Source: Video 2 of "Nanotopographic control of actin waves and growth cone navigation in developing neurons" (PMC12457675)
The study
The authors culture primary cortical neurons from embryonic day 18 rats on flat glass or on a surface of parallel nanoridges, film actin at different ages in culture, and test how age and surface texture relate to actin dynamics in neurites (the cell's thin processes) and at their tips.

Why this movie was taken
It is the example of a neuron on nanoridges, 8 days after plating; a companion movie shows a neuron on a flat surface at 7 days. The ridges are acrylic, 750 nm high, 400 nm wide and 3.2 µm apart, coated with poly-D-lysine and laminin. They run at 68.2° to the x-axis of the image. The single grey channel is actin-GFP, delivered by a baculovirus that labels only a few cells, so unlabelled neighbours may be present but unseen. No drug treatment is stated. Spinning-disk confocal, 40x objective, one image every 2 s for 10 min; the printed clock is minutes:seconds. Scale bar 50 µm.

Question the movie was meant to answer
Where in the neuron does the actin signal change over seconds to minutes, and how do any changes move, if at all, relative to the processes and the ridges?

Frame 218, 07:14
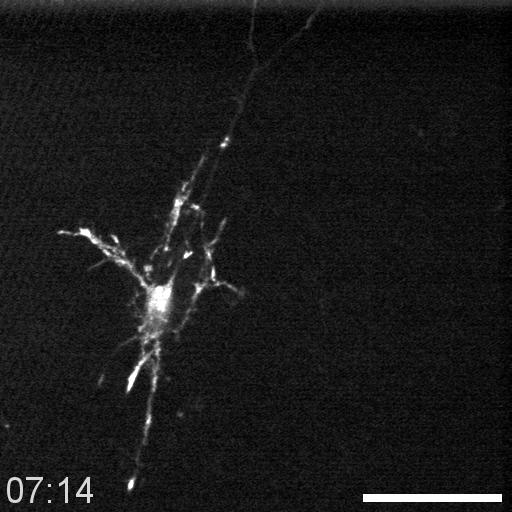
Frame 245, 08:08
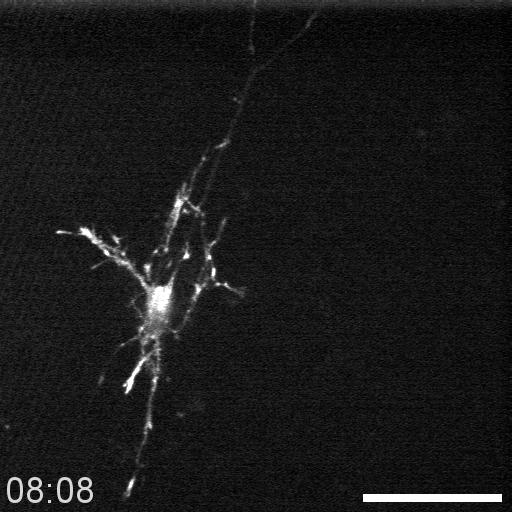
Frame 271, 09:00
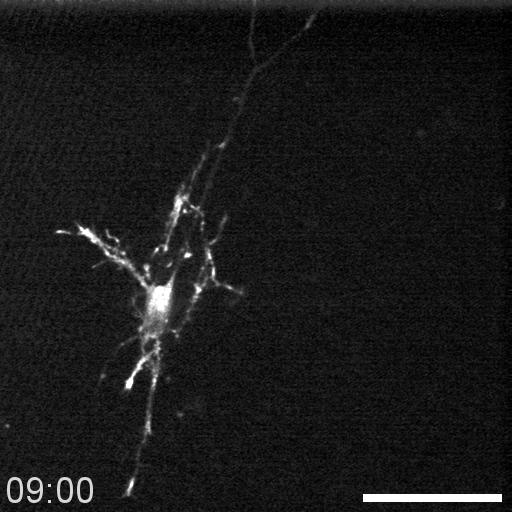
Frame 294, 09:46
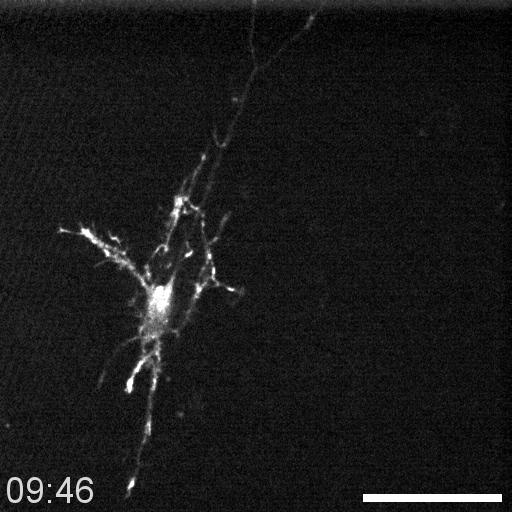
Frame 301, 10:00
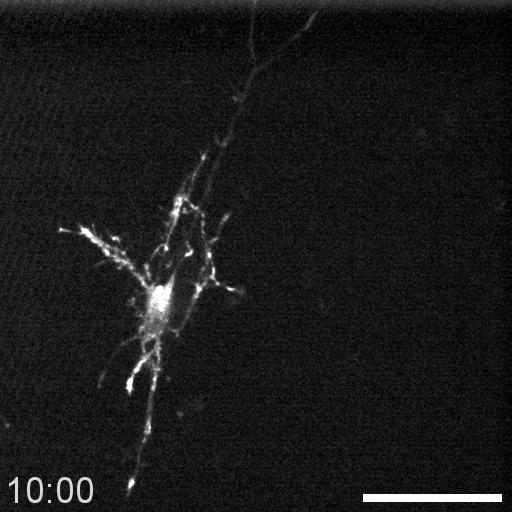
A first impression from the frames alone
Apparent self-contact followed by withdrawal, with a sudden curved filopodium on the other partner. Seen: from 07:24 the flare site sends a filopodium toward the end of the upper process. A faint thread may close the gap around 08:08-08:16, and a gap is visible again by 09:00. The upper process then loses roughly 5 µm of its thin point. At about 09:20 the opposite site gains a curved filopodium, about 5 µm of it in some 6 s. The notes explain that jump by growth plus refocusing. A different reading is that a stretched thread lets go: one piece recoils toward the upper process and the other stays on the long process and curls, so the loss and gain match in length and time. Contact-triggered withdrawal between processes of one cell (self-avoidance) is known in other neurons. Either would make this a mechanical or recognition event, not two unrelated filopodia.

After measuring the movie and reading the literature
Nerve-cell filopodium meets sister process, then swings away
In one event in one cell, a thin actin finger on a neuron's probable axon overlapped the tip of another process of the same cell for one image, then swung about 50° within four seconds, looked twice as long and shrank back, while the other process barely changed; whether they truly touched is untested.

What cannot be tested comes first: one optical plane and one actin channel cannot show whether two thin processes touched. The evidence is one event in one cell.

Neurons send out filopodia from bright actin patches. The first reader suspected that one, on the probable axon, joined the tip of another process of the same cell and tore free, loss on one side matching gain on the other.

A bridge in projection is real. While the filopodium was nearby, the weakest point across the gap averaged 10.2±3.6 counts; at 09:18 it was 25, with an almost evenly bright arch. It lasted one frame. An earlier bridge fell near 07:40-07:56, not 08:08-08:16, where the signal is marginal. The filopodium then turned from 164° to 132° to about 112° in four seconds and hardly moved for 20 s. Its apparent length went from about 4.8 to 10.5 µm, then fell to 5.2 µm. No skipped time, drift or field refocus explains this.

Two parts of the claim fail. The upper process does not recoil: it ends about 0.9 µm shorter, and its brightness does not drop when the arm appears. It dims later, but within its earlier range. So the arm's new signal did not come from it. Growth is also inadequate: published neuronal filopodia extend at about 0.066 µm/s, well over tenfold too slow. I infer that part of the filopodium was outside the focal plane and came into view as it swung.

Was there attachment and release? The largest turning step starts from the bridged frame. But turning began one frame before the bridge, and only 1 of 6 bridging episodes (1 of 2 strong ones) was followed by a swing. I put release at about 0.5 and a passing three-dimensional sweep at about 0.42. Spontaneous filopodial sweeping is well described, usually slower. Self-avoidance is not supported. The flat movie has no counterpart among its 14 strongest events, which says nothing about ridges at one cell per condition.

All five figures and the three supplementary figures were viewed; the same cell appears in Figs 1d, 3a and 4c, but this event is not described. The nearest paper, on rat hippocampal neurons, already reports filopodial contacts that detach and retract, sampled every half hour. What remains is one fast, nicely resolved example of a known behaviour. A z-stack with a membrane label, counting contacts and non-contacts, would decide.

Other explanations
1. Crossing in projection without adhesion: a 3D-sweeping filopodium passes the tip and drops into focus. About 0.42. For: added signal needs an out-of-plane source; rotation began before the bridge; spontaneous sweeping is known. Against: it is fast, about 14°/s versus mean 0.37±0.35°/s on glass in that paper, but the same paper cites 1.2 rad/s for macrophage filopodia.
2. A shared thread snaps and divides, loss matching gain (first reader): about 0.03. Arm box rises about 2,400 counts (f280-282) while the thin-tip box goes 1704 to 1445, within scatter, block means 1413 to 1396.
3. Self-avoidance with withdrawal of the contacted process: about 0.03. It shortens only about 0.9 µm over about 30 s and dims within its earlier range; 5 of 6 bridging episodes had no swing.
4. Pure rapid growth: <0.02; rate too high and it does not explain the angle change.
5. Skipped frames, drift or whole-field refocus: <0.02.

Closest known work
PMC3788765 (opened, passages), nearest: cultured rat hippocampal neurons; dendritic filopodia transiently contact one another, then detach and retract. Differs: imaged every 0.5 h, most contacts at least 1 h, dendritic filopodia. Left as new here: one candidate contact of about 2 s between a probable-axon filopodium and a process of the same cell, with the swing resolved.
PMC8960877 (opened, passages): filopodia rotate, sweep and buckle by actin twist. Same: pivoting in 3D. Differs: free or trap-held tips, mostly non-neuronal, slower mean rotation. It covers the leading rival almost fully.
PMC5626553 (opened, passages): neuronal filopodium extension 66±26 nm/s; used as growth limit.
PMC6605669 (search abstract only): self-avoidance retraction in C. elegans PVD dendrites; contacted process here does not withdraw.
PMC3765352 (search abstract only): hippocampal filopodia crawl over ridge-like lines, so height differences are plausible.

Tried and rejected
Matched loss and gain from a snapped thread: no matching loss. A 5 µm shortening of the upper tip: about 0.9 µm. A first length trace on a wide search path jumped to 14 µm at f281 by capturing the arm; redone on a narrow path. The missing 5 µm lying along the upper process: its brightness does not drop on release. My first bridge null (f1-180) was too easy because no filopodium was near; redone against f221-279. That the swing starts only after the bridge: rejected, turning begins at f278-279. Time gap, drift, whole-field refocus. Repeat in the flat movie: none.

